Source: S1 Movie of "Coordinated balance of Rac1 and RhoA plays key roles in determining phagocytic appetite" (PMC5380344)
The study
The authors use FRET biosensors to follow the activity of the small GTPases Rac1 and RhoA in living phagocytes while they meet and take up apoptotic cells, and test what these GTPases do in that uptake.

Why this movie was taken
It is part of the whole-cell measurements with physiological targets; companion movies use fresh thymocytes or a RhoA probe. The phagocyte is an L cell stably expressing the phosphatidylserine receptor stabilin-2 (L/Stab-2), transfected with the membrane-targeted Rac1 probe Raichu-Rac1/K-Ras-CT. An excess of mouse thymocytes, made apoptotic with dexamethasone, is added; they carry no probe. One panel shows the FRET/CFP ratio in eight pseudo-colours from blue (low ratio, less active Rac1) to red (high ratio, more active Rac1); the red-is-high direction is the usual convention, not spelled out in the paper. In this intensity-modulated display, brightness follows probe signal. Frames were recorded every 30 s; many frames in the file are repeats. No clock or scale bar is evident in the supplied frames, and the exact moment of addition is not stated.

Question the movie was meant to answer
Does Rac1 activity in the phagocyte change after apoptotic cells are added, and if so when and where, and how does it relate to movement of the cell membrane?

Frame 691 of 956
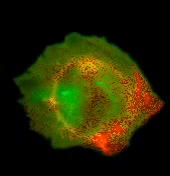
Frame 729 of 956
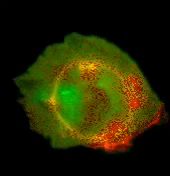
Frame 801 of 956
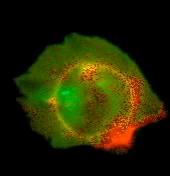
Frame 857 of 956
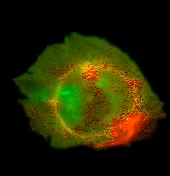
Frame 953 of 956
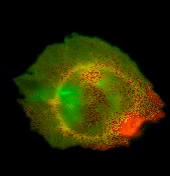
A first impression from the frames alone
Two probe-poor pockets form in series in one Rac1-high focus; the second tightens while moving inward. Seen: a stationary dim pocket is visible in the focus from about 817-844 to 871 and is still faintly present at 898. By then a second, rounder pocket with a probe-rich border has appeared nearer the side tip. The second pocket shrinks to a small spot by 953 and shifts slightly toward the first while the outer sheet withdraws. Pocket and border are both at the top of the ratio scale. Established: phagocytic cups, macropinocytic cups and circular ruffles all use Rac1 and actin and can close as rings. Inference: the corner may be a preferred cup-forming site that makes closures one after another, with Rac1 staying on across the floor as well as the rim. This is the best engulfment candidate in the movie, but no corpse is visible.

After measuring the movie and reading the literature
Successive dim hollows at one Rac1-active corner
In one cell built to eat dead cells, two dim hollows opened and filled in one after the other at the corner where the protein Rac1 was most active, after an earlier hollow there, but the movie cannot show whether anything was swallowed.

The tests that would decide this, depth stacks, labelled corpses, a fluid dye and raw ratios, cannot be run on this file. What follows is therefore a description of one corner of one cell, with a cautious reading.

When a phagocyte swallows a target, its membrane rises as a cup, closes and moves inward as a vesicle, and Rac1 drives the rise. The first reader saw two dim pockets form in turn in a Rac1-high corner and suggested a favoured cup-forming site.

Both pockets are there (2 of 2). The first sits near (120,134) from about frame 825 to 873 with a floor about 80% as bright as its rim, then fades. The second is deepest at 881 and fills by 953; its width falls from 8 to 5 pixels and it shifts about 6 pixels toward the first. The outer sheet shrinks meanwhile. But the second rim is never complete, so it is better called a refilling C-shape than a closing ring. An earlier hollow, from 707 to 809, has a clearer rim. It may be a separate event or the first pocket at an earlier stage, because backward tracking joins them across two shallow time points.

Lasting hollows are commoner here than in other red areas, 22% versus 0.4% of starts. That test was tuned after a stricter one gave the first pocket only three consecutive points, so it supports the sighting without proving it.

The best comparison is S2, with fresh thymocytes. There a focus becomes a lasting ring, travels about 15 pixels inward and moves to a lower-ratio colour. No S1 hollow does this before the movie ends. Yet the S2 site also filled in for a while before the lasting ring appeared, so filling does not exclude uptake. The paper reports Rac1 falling before a cup seals; the late S1 pockets stay in the top colour class, where a modest fall would be invisible. Equal Rac1 on floor and rim cannot be tested there, and in the earlier hollow the floor is often less red.

I lean toward repeated cup-like folding of a ruffling lamella, about even odds. Uptake of thymocytes and simple overlapping or moving folds both remain open.

No serial hollows were seen in the four other movies opened, mostly by eye. The source paper describes only Rac1-rich lamellipodia for this movie but cites repeated engulfment at one such site. Forced Rac1 activation is known to make many cups that stall or vanish. What is left as new is small: one further example, in one cell, with no evidence of uptake.

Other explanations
(1) Uptake of one or more thymocytes at this corner, about 25%. For: excess corpses; rough rim-to-rim size of 5-6 um could fit a shrunken thymocyte; S2 shows that a hollow can fill and then become a ring; the paper cites repeated uptake at one site. Against: no corpse image, no travelling ring before the end, no visible fall in ratio in the late pockets although clipping could hide one.
(2) Overlapping folds, thickness change or movement of the bright focus with no enclosed space, about 22%. For: projected 2D signal, incomplete rims, gap usually toward the thin sheet, second site already dim at 809. Against: the earlier hollow has a complete rim over several exposures and drifts coherently.
(3) Compression or clipping, about 3%. For: straight block edges, some clipped pixels. Against: persists across separate 30 s exposures and is rare in other red areas (post hoc).

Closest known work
Nearest opened: PMC5380344, the source. Same: Rac1-active lamellipodia, cups, and the cited idea of repeated uptake at one site. Left as new: only the description of two, perhaps three, successive hollows in this one corner.
PMC8203412 (opened in part): photoactivated Rac1 makes many cup-like premacropinosomes in one region; persistent Rac1 stalls them, and after switch-off about 70% disappear within minutes. Differs: macrophages, imposed Rac1, no biosensor.
Reference 14 of the source (Nagata group): not opened; my guessed id was not available and searches did not find it. Known only through the source. PMC3737501: not available.
PMC4179697, PMC8355319, PMC7416115: abstracts only, on cups and ruffles forming macropinosomes.

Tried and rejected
Closed-hole detector: needs a closed rim, so it does not suit the second pocket. Persistence-only null: 28% of starts reached 6 points, many at what looks like static perinuclear texture; replaced post hoc by a red-area null with a looser depth limit. Ratio of rim versus floor from hue: rejected for the late pockets (one colour class). Firm count of three separate hollows: withdrawn, because the earlier hollow and first pocket cannot be cleanly separated. Filling as proof of non-sealing: withdrawn after rechecking S2. S2 as a negative control for rings: failed; it has a clear ring with fresh thymocytes.

